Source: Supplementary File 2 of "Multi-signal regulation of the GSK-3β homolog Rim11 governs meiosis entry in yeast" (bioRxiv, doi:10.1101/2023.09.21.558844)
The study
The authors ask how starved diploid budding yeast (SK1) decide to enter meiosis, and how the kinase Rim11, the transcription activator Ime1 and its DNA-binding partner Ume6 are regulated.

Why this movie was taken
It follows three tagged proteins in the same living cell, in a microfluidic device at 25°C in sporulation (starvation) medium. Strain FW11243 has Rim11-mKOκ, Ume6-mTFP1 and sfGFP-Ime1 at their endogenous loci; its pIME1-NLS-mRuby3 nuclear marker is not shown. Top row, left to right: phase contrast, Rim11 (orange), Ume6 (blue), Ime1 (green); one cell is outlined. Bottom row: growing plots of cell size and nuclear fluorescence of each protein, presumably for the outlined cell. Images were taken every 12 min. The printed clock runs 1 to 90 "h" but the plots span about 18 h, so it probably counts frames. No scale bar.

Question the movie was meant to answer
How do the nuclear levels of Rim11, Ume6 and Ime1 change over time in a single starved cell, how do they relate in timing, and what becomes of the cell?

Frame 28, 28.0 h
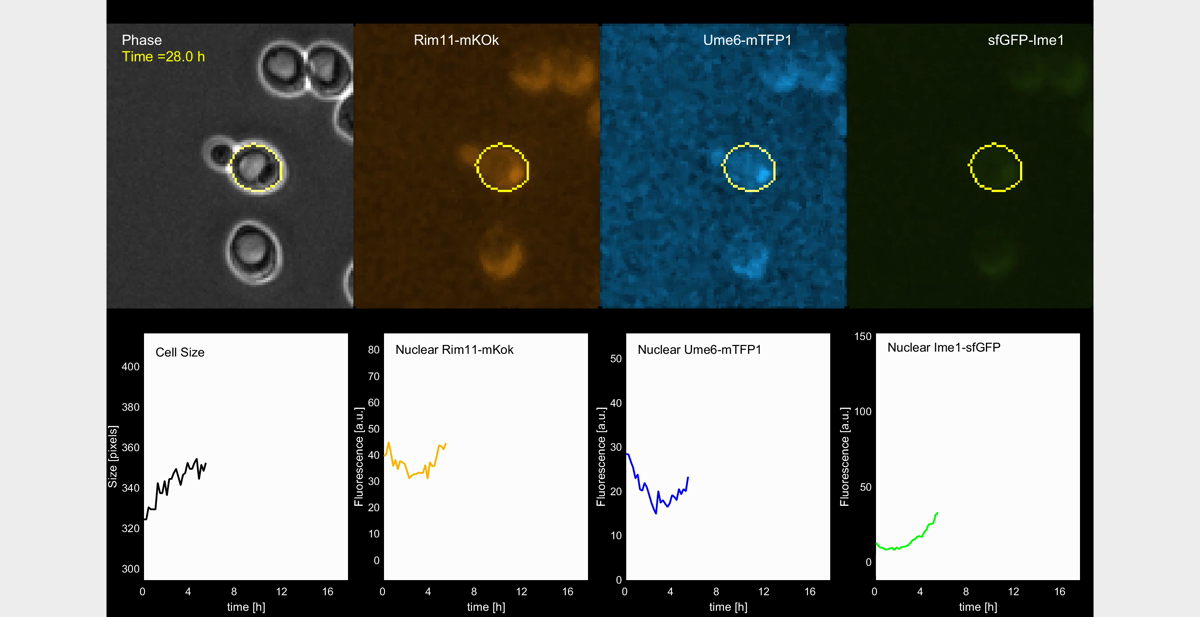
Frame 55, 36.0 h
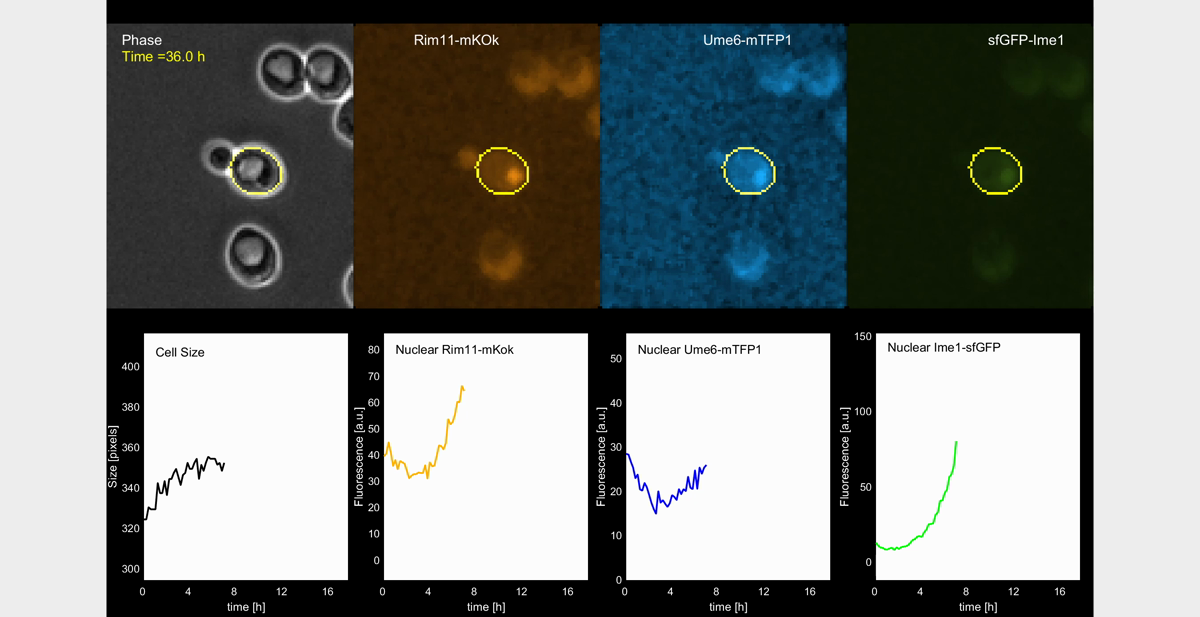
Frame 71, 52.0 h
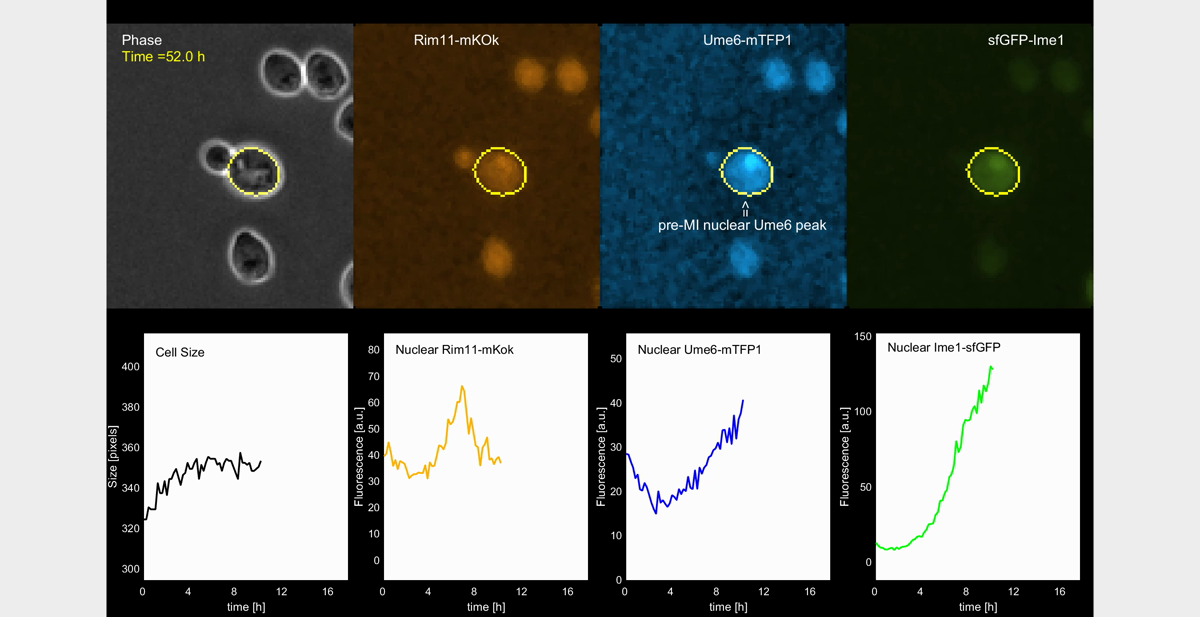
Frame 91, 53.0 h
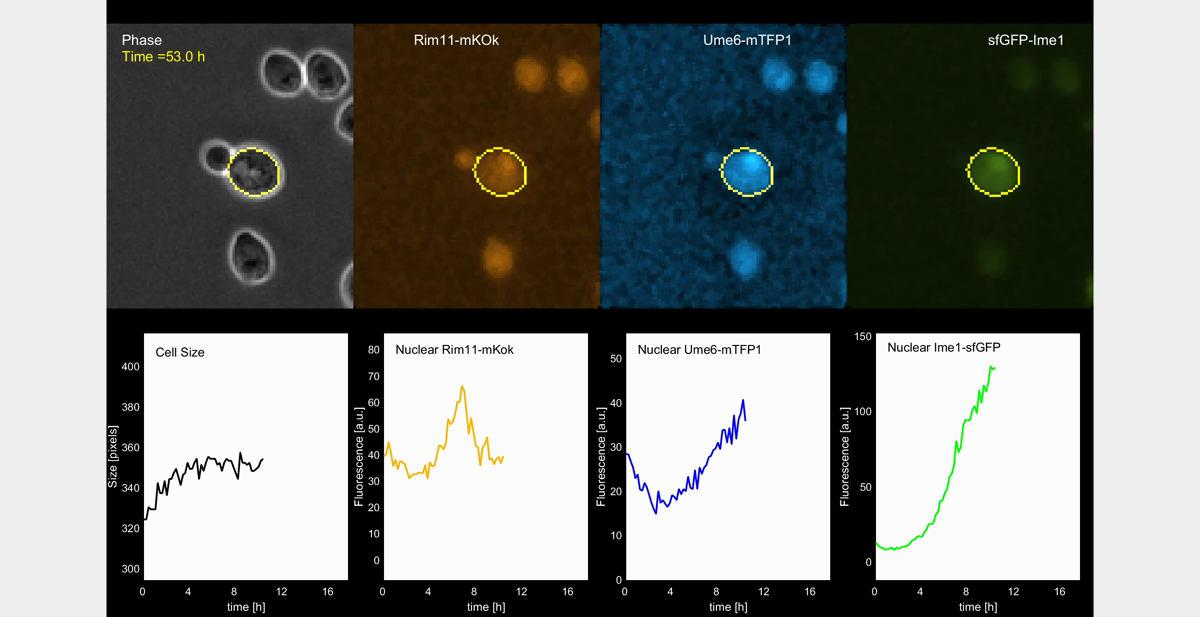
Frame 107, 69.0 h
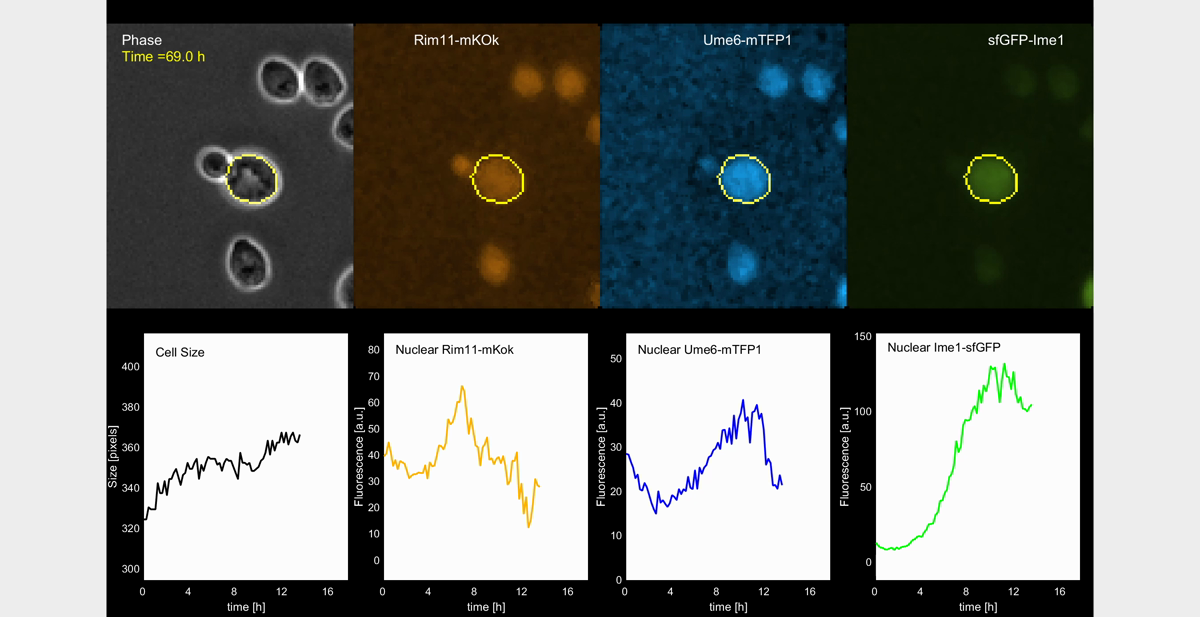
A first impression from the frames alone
Near-synchronous collapse of three separated low-Ime1 cells while the Ime1-rich cell survives. Seen: at about clock 45-46, three neighbours shrink and lose the round vacuole within roughly one 12 min step. Their Rim11 and Ume6 signals then fill the cell body. The adjoining pair might share a lineage event, but the third cell is separate, so private clocks alone explain the timing poorly. Inference: a common trigger such as a flow, osmotic, oxygen or pH step, or a starvation threshold, met cells in different states. The outlined cell, already high in Ime1, keeps its size and later forms probable spores. Meiotic entry might confer stress tolerance, or differ by chance in this tiny sample.

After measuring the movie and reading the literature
Three non-meiotic starved yeast cells collapse nearly together
About nine hours into starvation, all three fully visible neighbours that had not raised the meiosis activator Ime1 lost their vacuole and 26-30% of their visible area within two 12-minute steps, while the one outlined meiotic cell kept its size; the cause is untested.

Tests that would settle the cause, such as a viability dye, a vacuole-membrane marker, more fields, a flow log and a dark control, cannot be run on these files. The one available control is against a general rule: in the paper's other movie none of nine measured cells collapses, including five that by eye form no spores. That movie is of another strain and run.

What is seen is nevertheless clear. Near nine hours of starvation, three of three fully visible low-Ime1 neighbours lose the bright vacuole and 26-30% of their outline area between frames 63 and 65, and do not recover. The step is 24 to 58 times the usual noise. Those frames are unique, and focus and background show no matching change. The outlined meiotic cell and its small bud keep their size.

In the one cell caught between states, the vacuole has gone and Rim11 is evenly spread one step before the outline shrinks. Simple osmotic shrinkage should run the other way. Total Rim11 is conserved at the event while its concentration rises 1.5-1.7-fold, so mainly water and small solutes seem to leave. The weak green sum does fall 14-24%, and Rim11 itself falls later, so retention is incomplete. Vacuole membrane failure and death are inferences.

Timing is tight but not a single step if a cropped fourth cell is counted, which retracts 36-48 minutes earlier with its vacuole out of view. Uniform independent timing makes three cells in one step unlikely (0.0009), or 0.033 if the touching pair counts once, but the test is post hoc. I looked for an earlier shared failure at 4-6 hours. Support is weak: green doubles in the outlined cell too, the Ume6 spot disperses clearly in only two of three cells, and the still interior barely differs from the outlined cell.

I therefore favour terminal failure timed by shared starvation history at about 0.45, over an external step (0.25) and accumulated light damage (0.17). Whether meiosis protects cannot be told from one meiotic cell, and the low-green bud that stays intact speaks against a simple Ime1 rule.

The source paper does not show this. Figures 7 and S7 average non-meiotic cells, which the text calls quiescent. The nearest opened paper, PMC8594939, reports split fates and premature death of starved single cells; vacuole lysis is known in late meiosis and under a drug. What remains new is the close timing in three cells and the order in one: a modest case of a known kind.

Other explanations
(a) Common external step (flow, pH, oxygen, bubble) acting on susceptible cells, about 0.25. For: tight timing, and absence in the other run. Against: possible fourth cell 3-4 steps earlier; no size response in outlined cell or bud; no background or focus change. No flow log, so not excluded. (b) Cumulative light damage in four-colour imaging, about 0.17. For: same dose to all, and no collapse in the two-colour movie. Against: outlined cell survives; authors call imaging non-phototoxic. No dark control. (c) Spread by contact, about 0.05: fits edge cell, pairR, pairL, but not the separate lower cell. (d) Plain hyperosmotic shrinkage, about 0.03: order in the lower cell is the reverse. (e) Normal meiotic vacuolar lysis, about 0.02: these cells form no spores and stay low in Ime1. (f) Chance or another cause, about 0.03. Focus, drift, display and splice artefacts: excluded. Protection by Ime1 or meiosis: cannot tell. It rests on 1 meiotic cell; the bud (green about 10-16, like the neighbours; bleed-through uncertain) did not collapse, nor did 5 spore-less cells in the other movie.

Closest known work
Nearest: PMC8594939 (opened): single-cell movies of nutrient exhaustion show an abrupt fate divergence, with a minority having a pH crash at a shared time, early cytoplasm immobility and premature death. Same: split fates of starved cells under a shared environment and early failure. Differs: glucose exhaustion in batch; no vacuole-loss-then-shrinkage timing in the passages read. PMC6711709 (opened): vacuolar lysis in the precursor cell after gamete formation, absent in ndt80 cells. Same: vacuole lysis in sporulation conditions. Differs: meiotic and late. PMC8623074 (opened): drug-caused vacuole membrane permeabilization and death with plasma membrane intact to dye. Differs: chemical trigger. PMC6177259 (abstract only): quiescent and senescent starved cells. Left as new: only the near-synchronous timing in 3 cells and the order in 1.

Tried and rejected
Narrowed on rechecking: (1) my claim that all three cells shared an earlier failure at 4-6 h: green also doubles in the outlined cell, and Ume6 dispersal is clear in only 2 of 3; low plateau green is also what Fig. 7A shows for ordinary non-meiotic cells. (2) 'Frozen' interior: poor contrast with the outlined cell. (3) Fourth cell: retraction only, cropped. (4) Protein retention: holds for Rim11 at the event, not for the green sum or later Rim11. Other: fixed-threshold fluorescence area was biased by brightening and replaced by phase contours. pairR contour gives a false 0.71 ratio at frame 15. A bright-Ime1 cell at lower right enters view only after the event, so is no second survivor. Splice, drift and focus causes rejected. First control run failed on an index error, repeated.

